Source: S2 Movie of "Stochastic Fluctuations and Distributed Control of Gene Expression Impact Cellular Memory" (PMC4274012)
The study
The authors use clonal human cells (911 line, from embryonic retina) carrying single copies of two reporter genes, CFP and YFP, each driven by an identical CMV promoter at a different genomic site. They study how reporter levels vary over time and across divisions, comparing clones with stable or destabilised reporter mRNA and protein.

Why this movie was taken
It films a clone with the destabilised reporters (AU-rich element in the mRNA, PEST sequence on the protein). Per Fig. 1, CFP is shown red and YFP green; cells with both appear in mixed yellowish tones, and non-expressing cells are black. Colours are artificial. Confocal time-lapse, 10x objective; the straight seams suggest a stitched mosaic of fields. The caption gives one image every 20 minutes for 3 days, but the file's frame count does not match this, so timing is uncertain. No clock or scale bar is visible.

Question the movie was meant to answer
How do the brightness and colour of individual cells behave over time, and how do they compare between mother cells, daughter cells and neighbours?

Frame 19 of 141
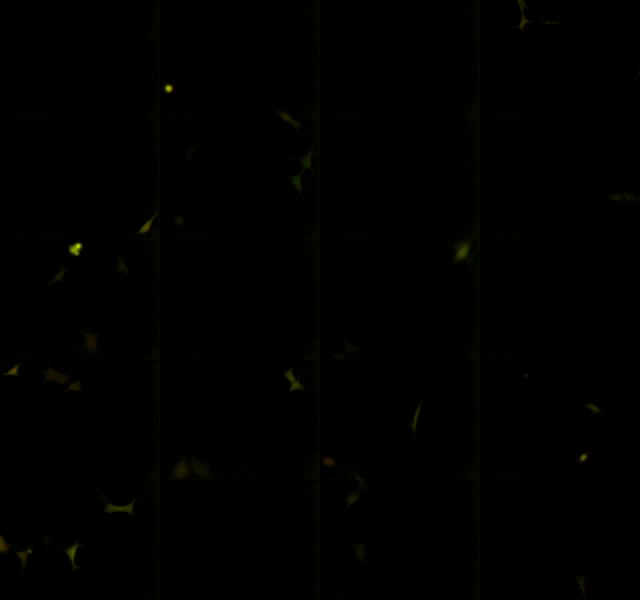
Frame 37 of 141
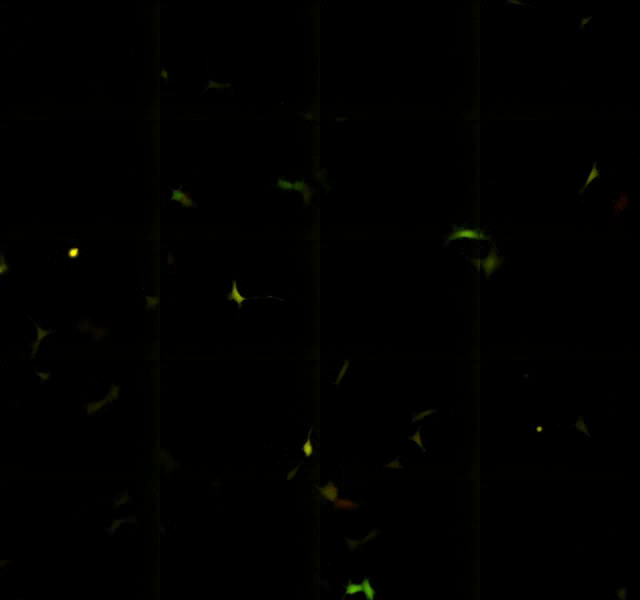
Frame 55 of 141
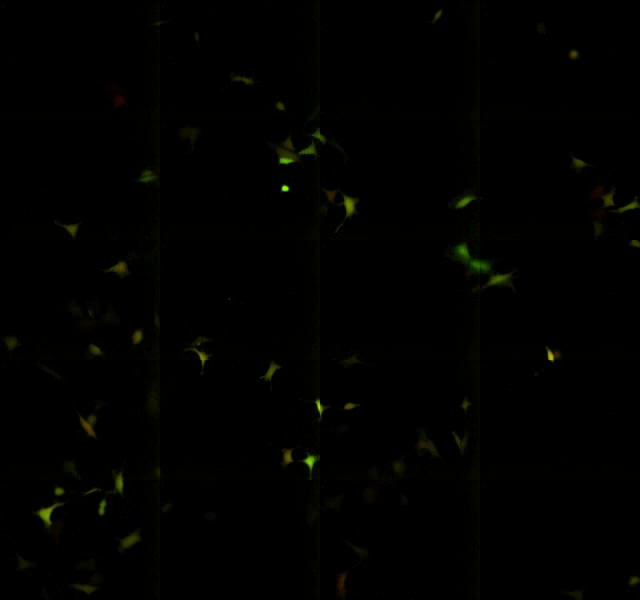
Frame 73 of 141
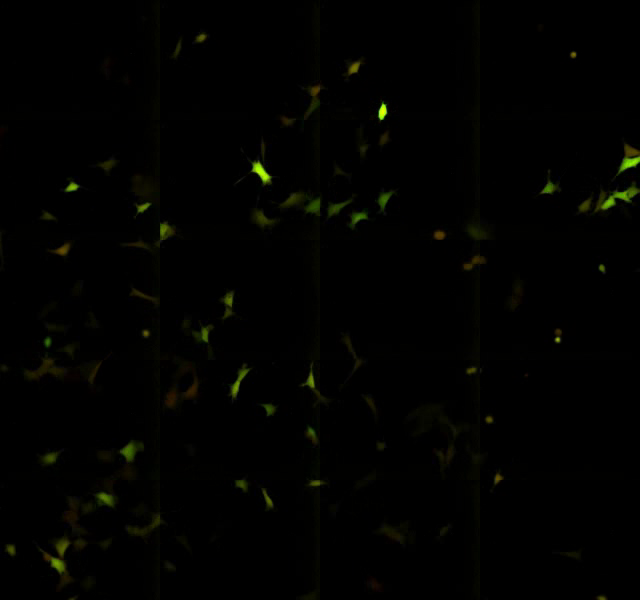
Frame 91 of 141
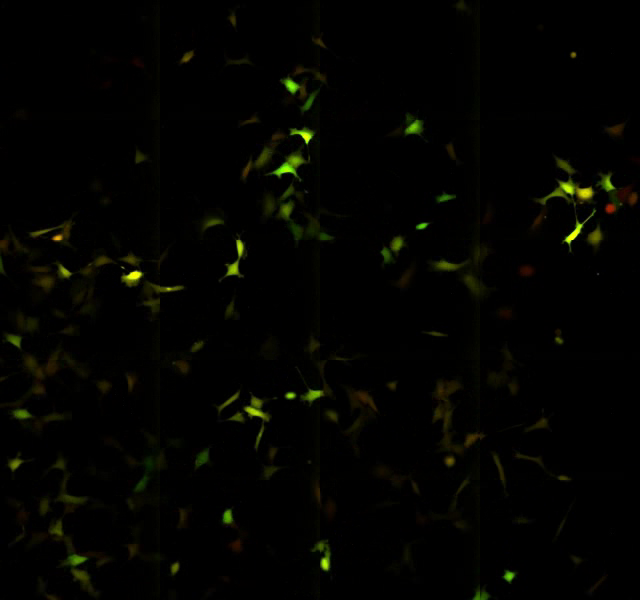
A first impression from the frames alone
A whole four-cell family loses YFP while largely keeping CFP. All four cells drift from YFP excess toward CFP over the same interval. My earlier measurements put summed YFP down by about two-thirds and CFP down by only about a quarter, with no new cells arriving. One random burst ending in one cell would affect one cell, and faster growth or degradation should lower both reporters. A locus-specific down-shift shared by cousins suggests that the timing of a promoter change, and not only its level, can be inherited from the mother or grandmother. A delayed or multi-step chromatin change at the YFP site is a guess. A difference in CFP and YFP half-life after a common fall in transcription is the main rival: if CFP is lost more slowly, a shared shutdown would look like this. The early family (frames 5-19), where CFP fell first and further, argues against a fixed half-life difference.

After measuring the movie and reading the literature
Four related cells dim one reporter together
In one family of four human cells, all four cousins lost much of the yellow reporter over the same stretch while losing less of the blue one, but a wider test did not show that relatives in this movie generally change together.

The flagged family is real, but the wider claim drawn from it is not established. One cell divides at frames 22-23, its two daughters divide between frames 46 and 49, and all four of their daughters then move from YFP excess toward CFP. At matched ages YFP/CFP falls by 0.7 to 1.6 log2 units in 4 of 4 cells, though one is slower and stops near neutral. Summed YFP drops 64% and CFP 31% between frames 57 and 69; until frame 65 only YFP has dropped. Dilution by growth cannot lower totals, so net YFP production must have fallen more than CFP production.

Simple artefacts fail. Duplicate frames were removed, unrelated cells show no common step, and only 1 of 53 newborn tracks elsewhere fell as far. Longer-lived CFP is contradicted by the authors' half-lives, CFP protein 5 h 40 against YFP 6.5 h, and by other declining cells in the movie, where CFP falls slightly faster.

Is the change inherited? The tests needed are sister and cousin synchrony against unrelated cells at equal distance and age. My first version suggested shared changes (r=0.36, p=0.037), but its tracking favoured links of similar colour. With colour-blind tracking the result was r=0.15, 26 pairs, p=0.23; in 6 pairs both sisters fell and in 10 only one did. The only other four-cell family I could trace did not fall together. Sister colour levels agree early (0.72-0.76, against about 0.1 in distance-matched cells, up to 9 frames), then cannot be told from neighbours. Early agreement may just be inherited protein.

So a YFP-selective fall in one family is seen; an inherited promoter state is possible; inherited timing is unsupported beyond this one case. Shared age, shared place and after-the-fact choice remain open. The next generation also diverges: one sister pair becomes CFP-only while other granddaughters recover, which argues against permanent family-wide silencing.

The idea is known. Fig. 5 of the source shows YFP falling together in sisters with CFP kept, in the stable clone, while the text denies lineage correlation in this clone by eye. Phillips and colleagues measured sister synchrony with short-lived reporters. What is left is a single two-colour example. The decisive test is hand-curated lineages from raw channels, with cousins compared with age- and distance-matched cells, and nascent-RNA imaging at both sites.

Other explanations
1) CFP outlives YFP after a common shutdown (5-10%). Against: measured protein half-lives YFP 6.5 h, CFP 5 h 40; in 482 declining windows from 114 tracks, rounded starts excluded, CFP falls slightly more (dG-dR +0.22), with 28 CFP-selective and 4 YFP-selective tracks of 178. For: CFP mRNA is slightly longer-lived, 1.9 v 1.5 h, a small effect; and a partial common fall is present, since CFP also drops 31%. 2) Shared age after division (about 15% as main cause of the synchrony): newborn ratio drifts 0.29 to 0.11 by age 10 frames then recovers; right shape, 4-10 times too small. 3) Shared place (about 20%): the cells stay close; unlabelled pairs within 80 px have weak change correlation 0.09-0.16 (colour-aided links); cannot be excluded for one family. 4) Chance plus post hoc choice (about 20%): single cells rarely fall this far (1 of 53), but many families were looked at by the first reader and sisters elsewhere do not significantly co-vary in change. 5) Focus, seam, bleaching, codec (5%): cells are soft-focused and cross a mosaic seam; no common ratio step in unrelated cells, and cells away from the seam fall too.

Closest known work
Nearest: PMC4274012 (source, opened), Fig. 5: one-reporter decline shared by descendants with the other reporter kept. Same: YFP, simultaneous in sisters, CFP retained. Differs: stable products, over several cycles, apparently permanent; here short-lived products, within one cycle, partly reversed next generation. PMC6418128 (Phillips and colleagues 2019, opened): short-lived reporters in mouse ES cells; sister transcription means and fluctuations correlated (rho 0.3-0.7), above distance-matched non-sisters for two genes; mother-daughter means 0.86-0.92, dynamics weakly similar. Differs: one luciferase reporter per line, no second-locus control. Abstracts only: PMC4021621 (asynchronous silencing of two retroviral genomes), PMC9183234 (silencing and reactivation of neighbouring genes). Left as new: one two-colour example of four cousins in the destabilised clone, no more.

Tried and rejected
Sister synchrony of ratio change: dropped after colour-blind re-tracking. Persistence of sister similarity through the cycle: not distinguishable from distance-matched cells after 9 frames (at 14-20 frames nearest non-sisters reached 0.72). Display step at frames 61-64: none. Duplicates: removed. Longer-lived CFP: contradicted. General post-division drift: real but small. Cousin statistics: only 1 other family traceable, negative. Limits: sister calls are automatic; 12 were looked at and most, not all, look like divisions. The first reader's early-family argument: the grandmother cell does turn greener while dimming over frames 17-22, but this spans mitosis and was not tested further.

